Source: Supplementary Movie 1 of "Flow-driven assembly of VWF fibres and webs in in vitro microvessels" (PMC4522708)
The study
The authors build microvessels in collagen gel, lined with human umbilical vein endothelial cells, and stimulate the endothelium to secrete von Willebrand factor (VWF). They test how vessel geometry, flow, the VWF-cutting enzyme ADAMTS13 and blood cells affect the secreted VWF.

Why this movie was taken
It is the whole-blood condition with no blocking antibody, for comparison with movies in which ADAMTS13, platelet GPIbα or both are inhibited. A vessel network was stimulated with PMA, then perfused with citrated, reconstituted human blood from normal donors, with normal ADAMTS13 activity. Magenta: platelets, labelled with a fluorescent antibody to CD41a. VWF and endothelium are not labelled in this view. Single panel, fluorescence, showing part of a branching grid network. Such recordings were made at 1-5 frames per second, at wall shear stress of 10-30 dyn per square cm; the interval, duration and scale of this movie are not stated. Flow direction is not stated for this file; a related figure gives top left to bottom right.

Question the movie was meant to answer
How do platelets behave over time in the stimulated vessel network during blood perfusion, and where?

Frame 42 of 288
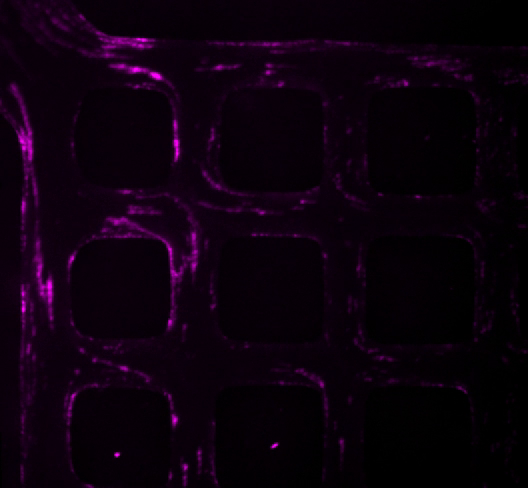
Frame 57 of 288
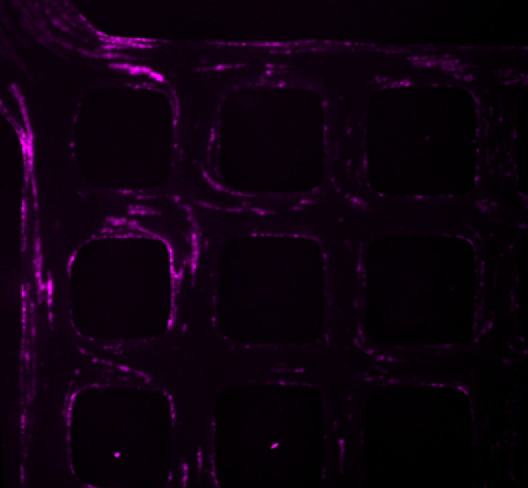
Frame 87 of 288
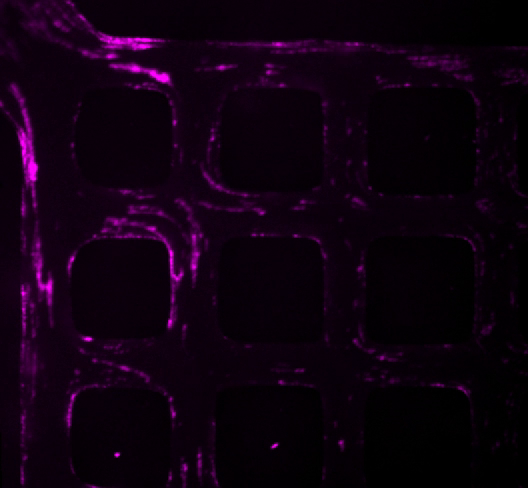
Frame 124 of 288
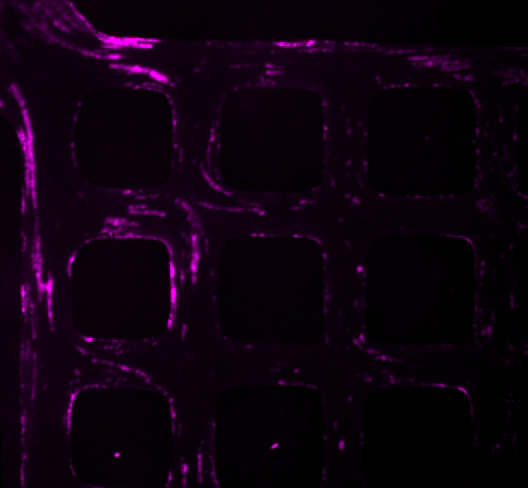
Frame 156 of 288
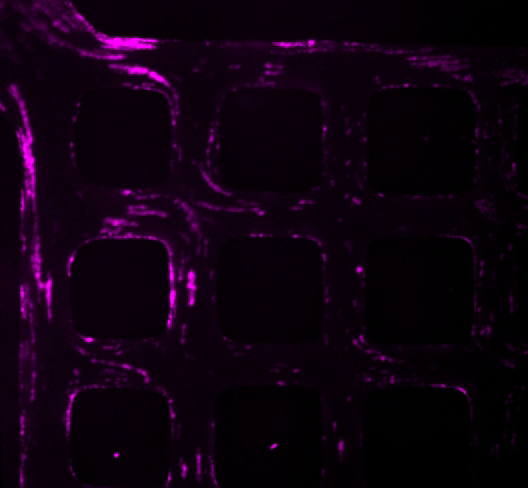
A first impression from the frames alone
One durable bundle repeatedly extends and sheds tails near the same corner, at irregular intervals. Seen: a tail slides and densifies by frame 41, is gone at frame 50, and is partly rebuilt by frame 57 and lost at 58. The notes record further losses near frames 157-162, 190 and 231. The dense upstream part survives every time. Between about frames 58 and 148 the bundle is dense but has no long tail. Inference: a fixed weak point beyond a strong anchor would give repeated extension and shedding. The long quiet period suggests that platelet load on the bundle is not enough to start a tail, and that fresh VWF supply, tension or a wall contact may be limiting. ADAMTS13 cutting, force and platelet detachment are not separable here.

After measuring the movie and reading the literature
Platelet-strand tails break repeatedly at one corner
At a vessel corner a lasting platelet bundle grows tails that break off at irregular times, and in a minority of losses across the film the freed material reappears downstream in one piece instead of washing away at once.

First, what could not be tested: VWF is unlabelled, depth is unresolved, there is one movie per condition, and hold time was not measured for every automatic pair. The cause of breaking is therefore open. The count also speaks against recapture as the usual fate: 89 of 104 abrupt losses had no downstream partner.

Platelets at the inlet pillar form a dense head that lasts throughout. Thinner tails extend round the corner and are lost suddenly. A kymograph and three tip thresholds give 14 losses, of which 12 are breaks and two are later releases. The list depends on threshold. Residual tips lie at 55-67 px in 26 of 33 readings, partly because that is where the head ends. The first reader's repeated extension and shedding is thus confirmed; a single strand with one exact weak point is not, since tails use more than one lateral track. The quiet period still contains small retractions.

The first large event is a jump, not a slide. Between frames 36 and 37 the tail moves 40 px downstream with its shape kept (correlation 0.90) and total signal changed by 1%. It remains for eight unique exposures and then disappears. A second jump, at frame 231, is visible in one exposure only, so it may have been caught in transit. At this corner 2 of 12 breaks show displacement and 1 of 12 a proven pause. Elsewhere a large clump moves about 36 px at frame 145 and remains to the end.

Across the field 15 of 104 losses pair with a downstream gain, against 5 upstream and about one expected from shifted timing. With ADAMTS13 blocked, 8 of 21 do, though its largest loss does not. Breaking and displacement can thus occur under inhibition, if residual enzyme is set aside. Losses are fewer there despite more platelets, which agrees with the authors that ADAMTS13 promotes removal; saturation may hide some. The GPIb-blocked movies hold too few platelets, and the labelled-VWF movie has focus changes.

The source says strings were 'constantly formed and removed' and reports trapped intact strands under GPIb block. Localized streamer failure is known in bacteria. What remains new is the timed break series and a few sightings of a held segment: a modest new case of a known kind.

One caution: Figure 6e's control curve drops near 145 s. Here exposure 145 carries a background step: whole-image mean falls 27%, local platelet signal about 5%. That plotted drop is probably mostly background.

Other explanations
1. ADAMTS13 cutting contributes to most breaks here (about 55%; compatible). For: far fewer losses in s4. Against necessity: s4 still sheds. Not separable.
2. Several strands at different depths, not one renewed strand (about 50% as part of the picture). For: different lateral tracks and residual tips ranging from 55 to 82. Against: 26 of 33 readings at 55-67. Depth cannot be tested in a single widefield plane.
3. Loss of individual platelets rather than segments: under 10% for 36-37 and 144-145, quite possible for small retractions and unpaired losses.
4. A displaced piece is merely photographed in transit: likely enough for 231 (one exposure) and for some automatic pairs; excluded for 37-49 and 145-288.
5. Limiting VWF supply or platelet load sets the quiet period (about 10%; untested, VWF not labelled).
6. Splice, focus or display artefact (about 5%): frame 231 has a global background step, but 36-37, 49-50 and 144-145 are local and lack one of that size.

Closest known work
Nearest opened: PMC4522708, the source (same movie). Same: continual formation and removal, anchoring at corners, trapped intact strands in GPIb-blocked vessels. Left as new: a timed series of 12 breaks at one corner and a few direct sightings of a segment displaced and held.
PMC4997318 (opened, passages): bacterial streamers creep and then fail locally, leaving both sides almost intact. Same mechanical kind; different material, failure far from walls, no recapture in the passages read.
PMC12687593 (opening only): simulated reversible VWF-platelet aggregates; free, not anchored.
PMC7197795 (opening only): ADAMTS13 cleavage of endothelial VWF strings under flow; no fragment fate in the opening.
PMC6053440 (opening only): erythrocytes on VWF strings.
From memory, untested: local elongation of anchored VWF strings before ADAMTS13 cleavage; search a check did not find it. The searches cover titles and abstracts only, so absence is weak.

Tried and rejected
Duplicate frames as cause of jumps: rejected, but duplicates did shorten the second catch to one exposure. Drift: about 1 px. Global step at 231 as cause of all losses: rejected. One strand renewed at an exactly fixed point: not supported. Periodic shedding: waits 1 to 26 exposures. Full ADAMTS13 activity as a requirement: not supported by one blocked movie; residual activity not excluded. Movie s6 pairing: discarded. Speed of the leading spot: argmax tracking switched features at frame 30, unused. Physical scale: scale bars not reconciled, so px only.
NOT RUN OR NOT POSSIBLE: hold duration for every automatic pair; labelled VWF; depth; replicate movies; shear series.

